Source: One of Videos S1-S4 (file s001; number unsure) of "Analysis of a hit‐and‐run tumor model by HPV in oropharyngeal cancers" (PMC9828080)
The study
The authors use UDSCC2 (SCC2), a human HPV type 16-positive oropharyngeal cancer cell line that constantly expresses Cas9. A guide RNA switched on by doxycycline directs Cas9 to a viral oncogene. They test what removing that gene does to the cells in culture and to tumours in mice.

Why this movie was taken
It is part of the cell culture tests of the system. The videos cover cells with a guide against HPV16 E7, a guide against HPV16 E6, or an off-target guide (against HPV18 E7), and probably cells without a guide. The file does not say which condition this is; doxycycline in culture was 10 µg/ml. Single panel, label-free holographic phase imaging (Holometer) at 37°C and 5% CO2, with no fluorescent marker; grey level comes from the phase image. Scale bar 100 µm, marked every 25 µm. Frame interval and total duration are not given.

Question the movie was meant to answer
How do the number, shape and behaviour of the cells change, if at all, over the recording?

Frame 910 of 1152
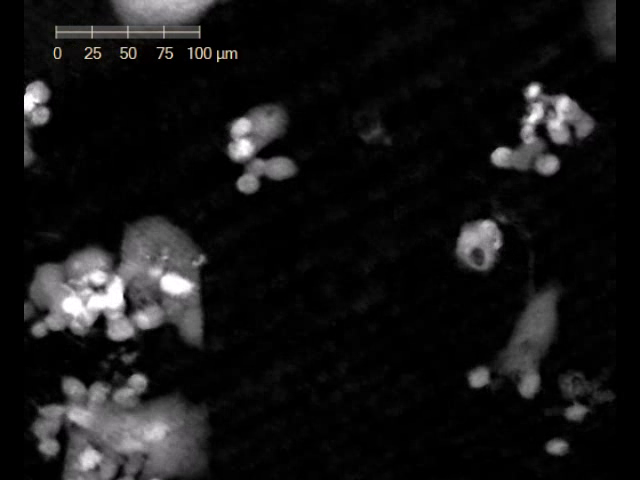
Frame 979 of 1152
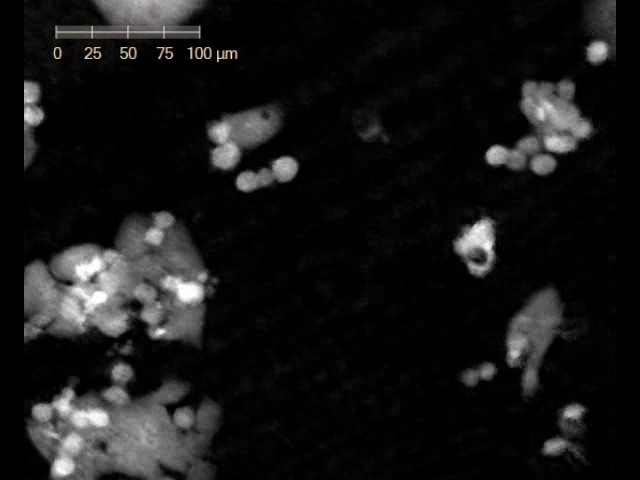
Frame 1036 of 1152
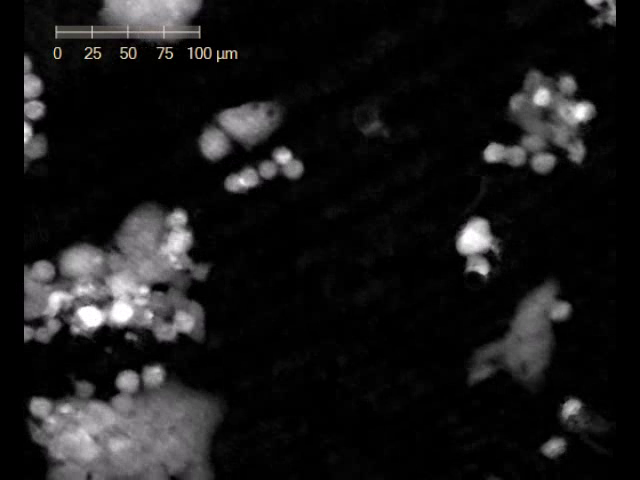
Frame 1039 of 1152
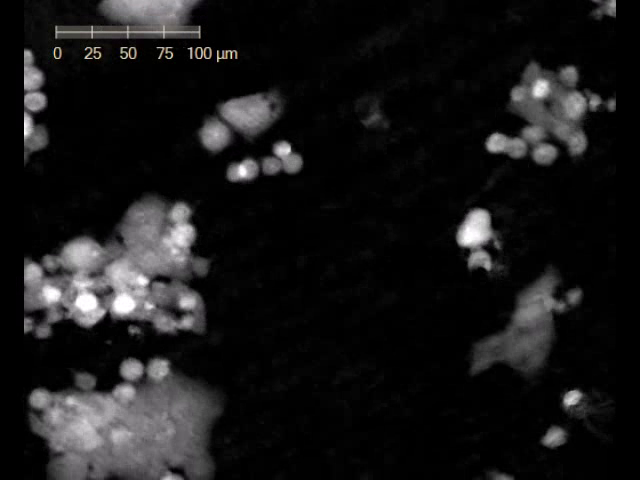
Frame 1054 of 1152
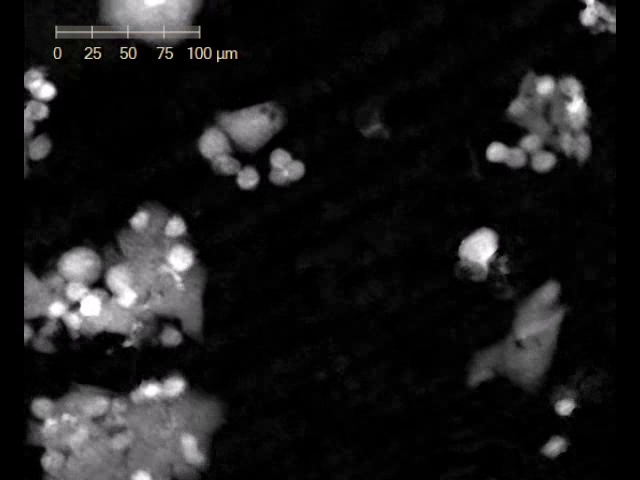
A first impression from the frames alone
A small cell group encloses a large void, opens, reseals, and ends with grey rounded content inside. The void is clear from 887. The mass opens into a dense body and a cup around 1036-1054, then is a closed thick ring again by 1081 and keeps that form to 1150. The inside is grey rather than background-dark late on, and it has a rounded outline. Reversible opening with a rim that stays dense argues against simple swelling to death. Competing explanations are a fluid lumen between a few epithelial cells (a tiny cyst), a giant vacuole in one cell, or a whole cell enclosed by others. Grey content could also be the thin roof and floor of a hollow dome, because phase sums through depth. Spontaneous lumen-like closure or cell-in-cell structure is not part of the described test system.

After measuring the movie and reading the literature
A cell clump's cavity opens, then re-forms
In one small clump of virus-positive throat cancer cells, small bubbles merge into a cavity about as wide as a cell, the cavity opens within about 20 minutes and a new one forms about an hour and a half later; one cell in another of the paper's movies loses a similar cavity twice and rebuilds it to large size once.

What cannot be tested comes first: there is no membrane, nuclear or fluid label and no depth, so vacuole, lumen and discharge to the medium cannot be told apart for certain.

What is seen: taking the stated 96 hours over 1152 frames, a frame is 5 minutes (inferred). Around 847-857 one end of the clump fills with several small voids, which merge to two and then to one by 877-883, while two attached cells swell and fade. The void widens from about 12 to 16 µm. It is partly breached at 955-963, when the clump resolves into two round bodies above an open crescent, and closes again. At 1035 it bulges as a bubble with a hardly visible wall, and by 1039 the wall is gone. Ruffled material follows and a new rimmed compartment is there at 1057. My automatic void measure did not register this opening, so it rests on images and line profiles. The clump stays dense and its summed grey rises by half, but so does that of its neighbours: it is alive like them, no more.

The grey inside is weak evidence for a swallowed cell. Void medians in valid windows (61-96) lie below the 5th percentile of free round cells (105; median 153), although single frames go above it. Grey was already present at 941-949 and went down later. A small fragment at 1071-1081 is not excluded.

In s003 one apparent cell merges small vacuoles into a void of 500-700 pixels, loses it between 885 and 887 and keeps its body; a second giant void forms and is lost at 1093-1095, after which only small voids return. So loss with regrowth to large size is counted once in each of two objects, in two of four movies. At least five other vacuolated or ballooned cells noticed fade or die. I put the vacuole at 55% and a leaking intercellular lumen at 25%. The guide in each file is unknown, so nothing is tied to E7 loss.

The paper does not mention this in the text and figures opened. The nearest opened paper, PMC11542918, has giant vacuoles made by coalescence, reversible with survival, in detached cells and by gradual breakup; methuosis papers end in rupture. Abrupt loss and regrowth in adherent carcinoma cells is what is left. A fluid-phase dye with a membrane label, imaged every minute, would decide it.

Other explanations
(1) Lumen between two or more cells that leaks and reseals, about 25%. For: the object is multicellular (two round bodies and a crescent at 957). Against: starts as several voids at one end; crescent-shaped single body; apparent single-cell case in s003.
(2) Cell-in-cell or engulfed corpse, about 7%. For: side cells die just before (841-871); small bright body in the void at 1071-1081; some frames have void grey in the range of dim free cells. Against: no cell seen entering, medians of valid windows (61-96) below the free-cell 5th percentile (105), grey goes down again, no inner cell border. An engulfed small fragment is not excluded.
(3) Ring of cells or through-hole over bare substrate, about 6%. For: s003 void is at background grey (0-1). Against: main void mostly above background when closed; multi-void origin.
(4) Vacuolated cell on its way to death (methuosis-like), about 5%. For: most other vacuolated cells noticed fade or die. Against: clump stays dense and grows like its neighbours to the end; recording stops at 1152.
(5) Focus, phase or stage artefact, under 2%.

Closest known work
NEAREST: PMC11542918 (opened at passages): giant unilocular vacuole by coalescence in mammary epithelial cells; no cell inside; reversible with survival. Differs: matrix-detached cells with F-actin disrupted; disappears by gradual breakup into small vacuoles. What is left as new: abrupt loss and renewed growth of such a cavity in adherent carcinoma cells with no vacuole-inducing drug described.
PMC3118192 and PMC4329815 (opened at passages): macropinosomes coalesce into giant vacuoles in cancer cells; same onset, but end in cell rupture; Ras-induced vacuoles are reported not to regurgitate their contents.
PMC6023832 (opened at passages): endocytic vacuoles (over 2.5 µm) of pancreatic acinar cells fuse with the plasma membrane or rupture inside; same exit, different cell and stimulus.
PMC7262877 (not opened, abstract opening): Dictyostelium contractile vacuole. PMC11269295 (not opened, abstract opening): lumens in pancreatic tumour organoids.

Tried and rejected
Reconstruction-based void depth: unstable at the thin rim. Half-depth threshold: usable when closed, fails during the opening. Fixed-threshold tracking of the s003 void took other dark gaps; replaced by hand seeds, of which values at 1075-1095 and several later ones (about 150,000 px) leaked into background and are rejected; those frames are by eye. Disc mass at s003 collapse: uninformative. Automatic void detector: no track for the known target in main, so it supports neither a count nor an absence. Mass gain as a sign of special health: rejected, neighbours rise alike. Whole-cell-inside: disfavoured on grey, not excluded for a fragment. Searches: no match; titles, abstracts and open-access papers only. Not run: outline volume across the s003 collapse (confluent neighbours and the frame edge prevent a clean outline) and any label or depth test.

